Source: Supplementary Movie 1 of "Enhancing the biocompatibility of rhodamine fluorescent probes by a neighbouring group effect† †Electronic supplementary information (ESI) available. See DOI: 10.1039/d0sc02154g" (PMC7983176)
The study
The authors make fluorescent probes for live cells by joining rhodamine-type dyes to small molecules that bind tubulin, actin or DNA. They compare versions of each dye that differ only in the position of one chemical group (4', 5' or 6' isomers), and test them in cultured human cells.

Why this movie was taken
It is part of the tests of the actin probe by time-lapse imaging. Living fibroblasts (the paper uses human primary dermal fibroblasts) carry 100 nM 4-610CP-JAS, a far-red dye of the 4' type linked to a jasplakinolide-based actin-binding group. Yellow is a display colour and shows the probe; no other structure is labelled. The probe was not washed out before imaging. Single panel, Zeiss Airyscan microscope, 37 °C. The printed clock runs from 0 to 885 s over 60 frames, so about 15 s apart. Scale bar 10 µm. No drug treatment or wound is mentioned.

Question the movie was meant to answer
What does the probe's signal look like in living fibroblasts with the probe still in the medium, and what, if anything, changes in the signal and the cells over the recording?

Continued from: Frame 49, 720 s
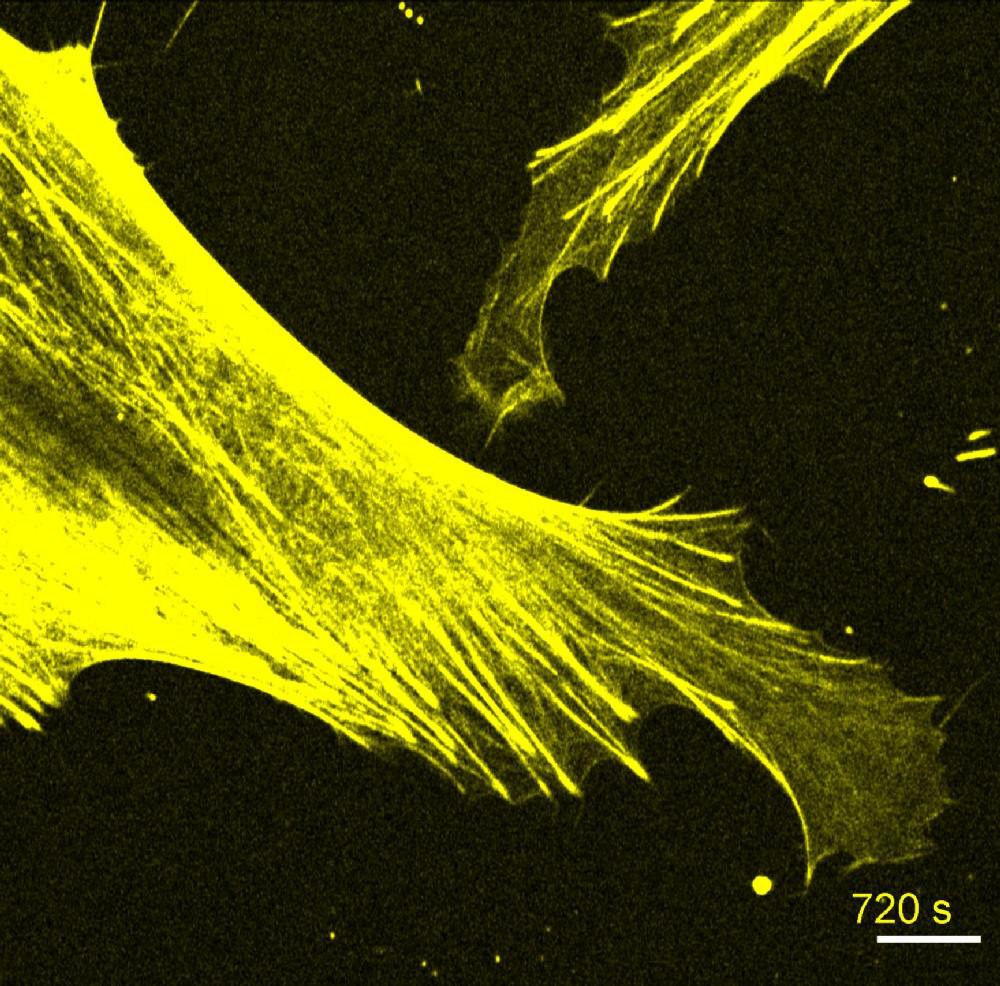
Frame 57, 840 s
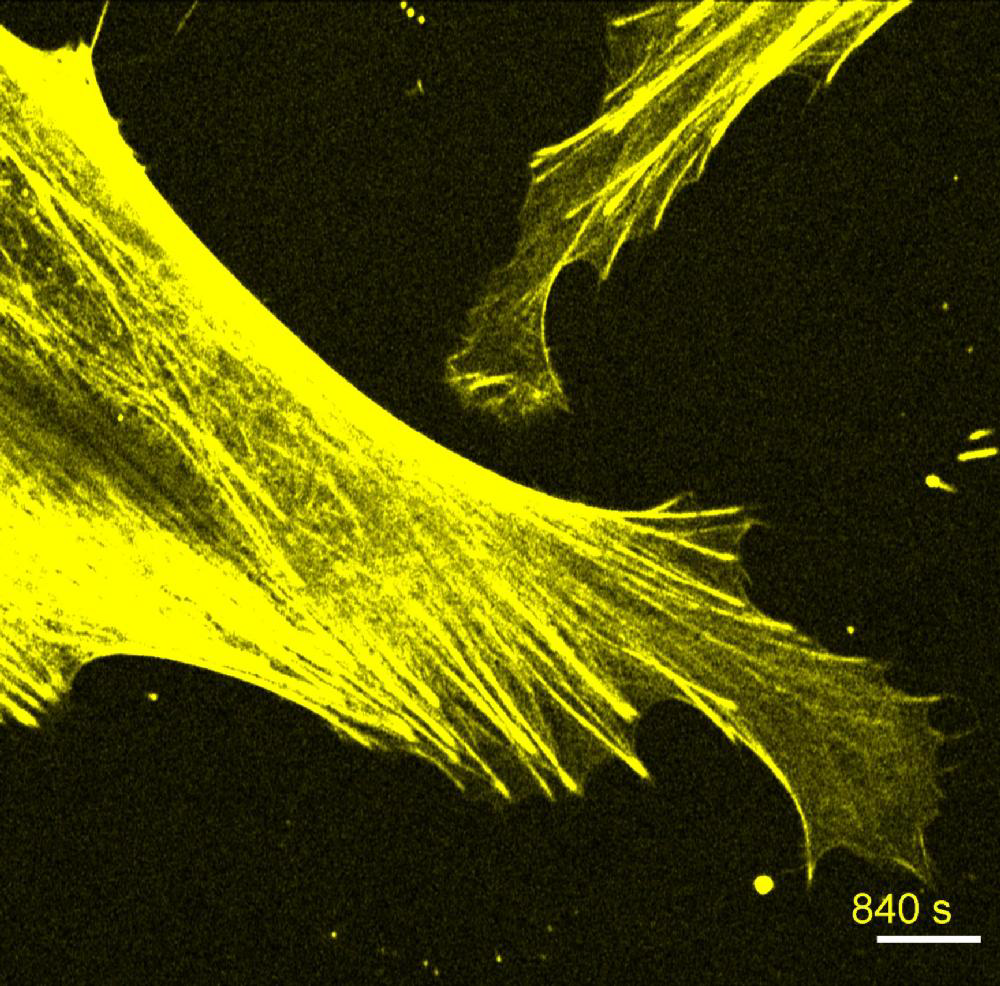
The second fibroblast retracts its forward spike and shifts its effort to the outer side of the tip. The spike persists at 735 s but is gone by 765 s without touching the large cell, favouring a filopodium or ruffle over a lasting tether. A bright fold then juts from the outer corner at 795 s, and by 840 s the corner has moved out about 1–2 µm, with F-actin gathered into short bundles roughly parallel to the front and a blurred fringe ahead. This could be a ruffle folding back or myosin compacting the lamella. The inner concave rim holds, and farther up the cell a thin veil fills a once-concave gap between stress fibres.

The large cell's far lobe pushes its lower outer corner out about 2 µm, while the rim behind becomes a concave, actin-lined arc, probably contraction between two adhesions. Its long outer spike gives way to a curled filament, which suggests lost tension.

Most stress fibres hold position. The lobe's interior keeps its brighter label with no further rise, and edge actin still turns over at 14 minutes.

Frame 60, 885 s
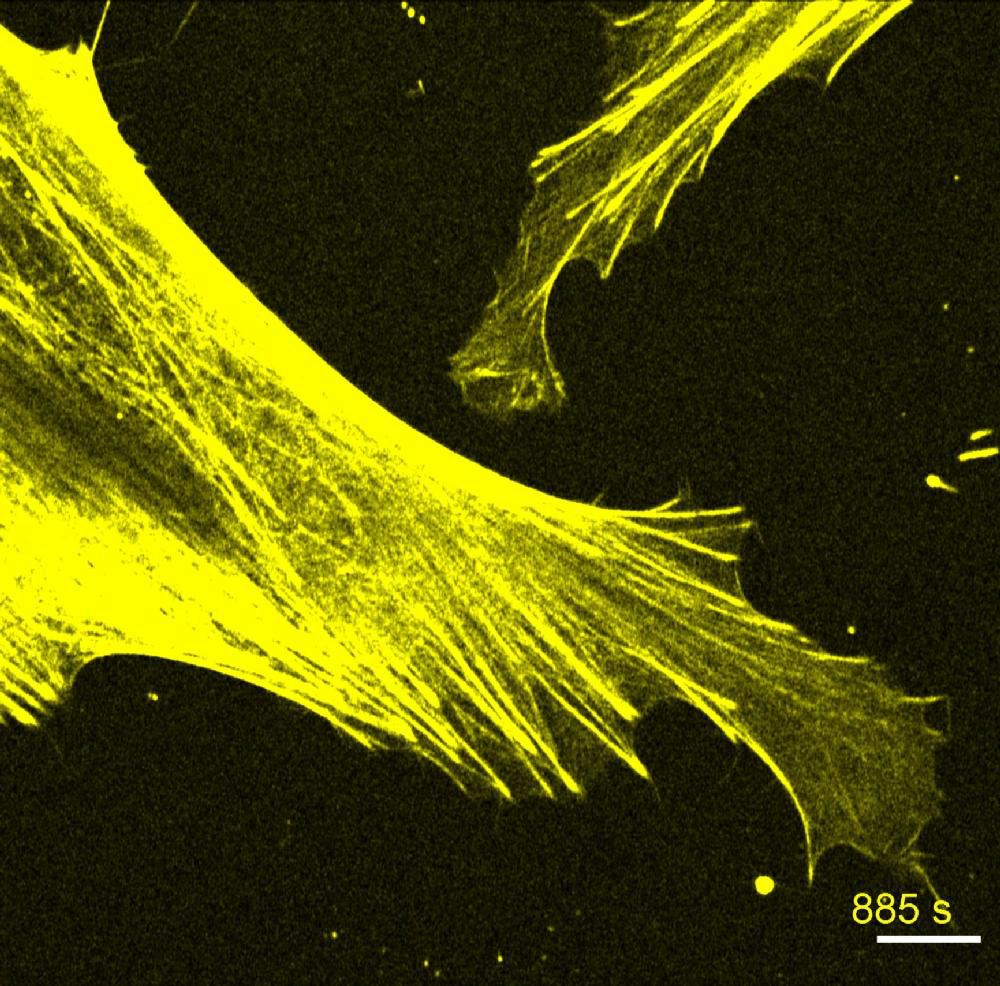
The second fibroblast draws its exploratory tip in: the blurred fringe gathers by 870–885 s into a smoother, rounded rim about 1 µm back, while the outer flank just behind narrows by a similar amount. Short F-actin bundles persist behind the front, fitting myosin-driven compaction of the lamella, though a collapsing ruffle remains possible.

The large cell's far lobe gives up the corner it had just extended. From about 870 s the thin sheet there recedes and F-actin spikes cross at the new corner, one trailing outward like a retraction fibre. That 2 µm push therefore was not secured, probably for lack of lasting adhesion. The curled filament beyond the lobe is not lost: by 885 s it has shortened into a fine, straight thread spanning two neighbouring spike tips, as if drawn taut again.

Most stress fibres remain in place. The lobe ends about half again as bright as it began, while the large cell's central actin mesh has not brightened, so F-actin has probably accumulated locally. Over nearly 15 minutes, bound probe has allowed edge F-actin to extend, bundle and withdraw; without an unlabelled control, slower turnover cannot be excluded.

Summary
Fibroblasts pair long-lived contractile actin bundles with thin, fast-changing edges, and here the two ran on different timescales. Most stress fibres and taut concave rims kept their layout from 0 to 885 s, as expected of myosin-loaded bundles held at adhesions, though neither was labelled. The second fibroblast changed most. Its early veil was gone from one side of its spike by 225 s, leaving a concave rim and a brighter spike. A fan opened on the other side by 300 s and was gone by 360 s; another began across the spike at 330–345 s and spread by 420 s. By 525 s this had become a bundled tip, flanked by a smooth concave rim, while the outer 6 µm or so of the spike dissolved. The tip broadened to 600 s, compacted by 720 s and drew in slightly by 885 s, still roughly 12 µm beyond the nearest stress-fibre end. The large cell's far lobe kept extending and withdrawing spikes and folds; its outer rim moved out about 2 µm overall, mostly by 420 s, and then made no further net gain.

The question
The movie answers this partly. With probe unwashed, fibrous F-actin stands out against dark medium from 0 s onward, in stress fibres, thin veils and spikes. Labelling of the large cell's central mesh stays level, although saturation hides changes in the thick regions. Labelling does rise locally: the far lobe's interior gains about half by the end, and the large cell's upper shoulder and parts of the second fibroblast also brighten. Debris stuck nearby keeps a constant signal, so focus or illumination is an unlikely cause; local F-actin gain is more likely, but continued probe binding there cannot be excluded. The cells stay spread. Edge actin keeps remodelling: compare the second fibroblast's tip at 240 and 525 s, and its forward spike at 720 s with its absence at 885 s. The probe therefore does not stop edge turnover over 15 minutes. Without an unlabelled control, slowed turnover cannot be excluded; in 3T3 fibroblasts, submicromolar free jasplakinolide slows actin-driven bead transport on lamellipodia (PMC5299216). Longer exposure and other isomers are not tested.

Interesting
1. The second fibroblast extends its tip along a spike present at 0 s. The spike's outer part dissolves by 525 s, but its inner shaft persists as a bundle behind the new tip. In rat fibroblasts, adhesions along filopodia matured only where the adjoining lamellipodium cycled forward and back (PMC4167701), and here fans cycled on both sides of the spike first. The sequence is clear; guidance or adhesion maturation is a guess. Imaging paxillin with F-actin and laser-cutting spikes would test it.

2. The large cell's concave edges creep the same way relative to stuck debris. The upper rim moves outward about 1.5 µm at a nearly steady 0.1 µm/min, and the lower rim moves inward by 0.5–2.5 µm, mostly after about 400 s. This could mean slow sideways migration or a tension imbalance. I am confident in the shift, not its cause. Traction-force microscopy, with and without a myosin inhibitor, would test it.

3. In the large cell's lamella, an isolated bundle visible at 0 s loses more than half its contrast by 240 s and most of it by 525 s, while bundles near the upper shoulder become brighter and more distinct. Load may be moving to edge bundles. Constant debris signal argues against a focus change, so confidence in the fading is moderate; the cause is a guess. Z-stacks with zyxin and myosin markers would help.

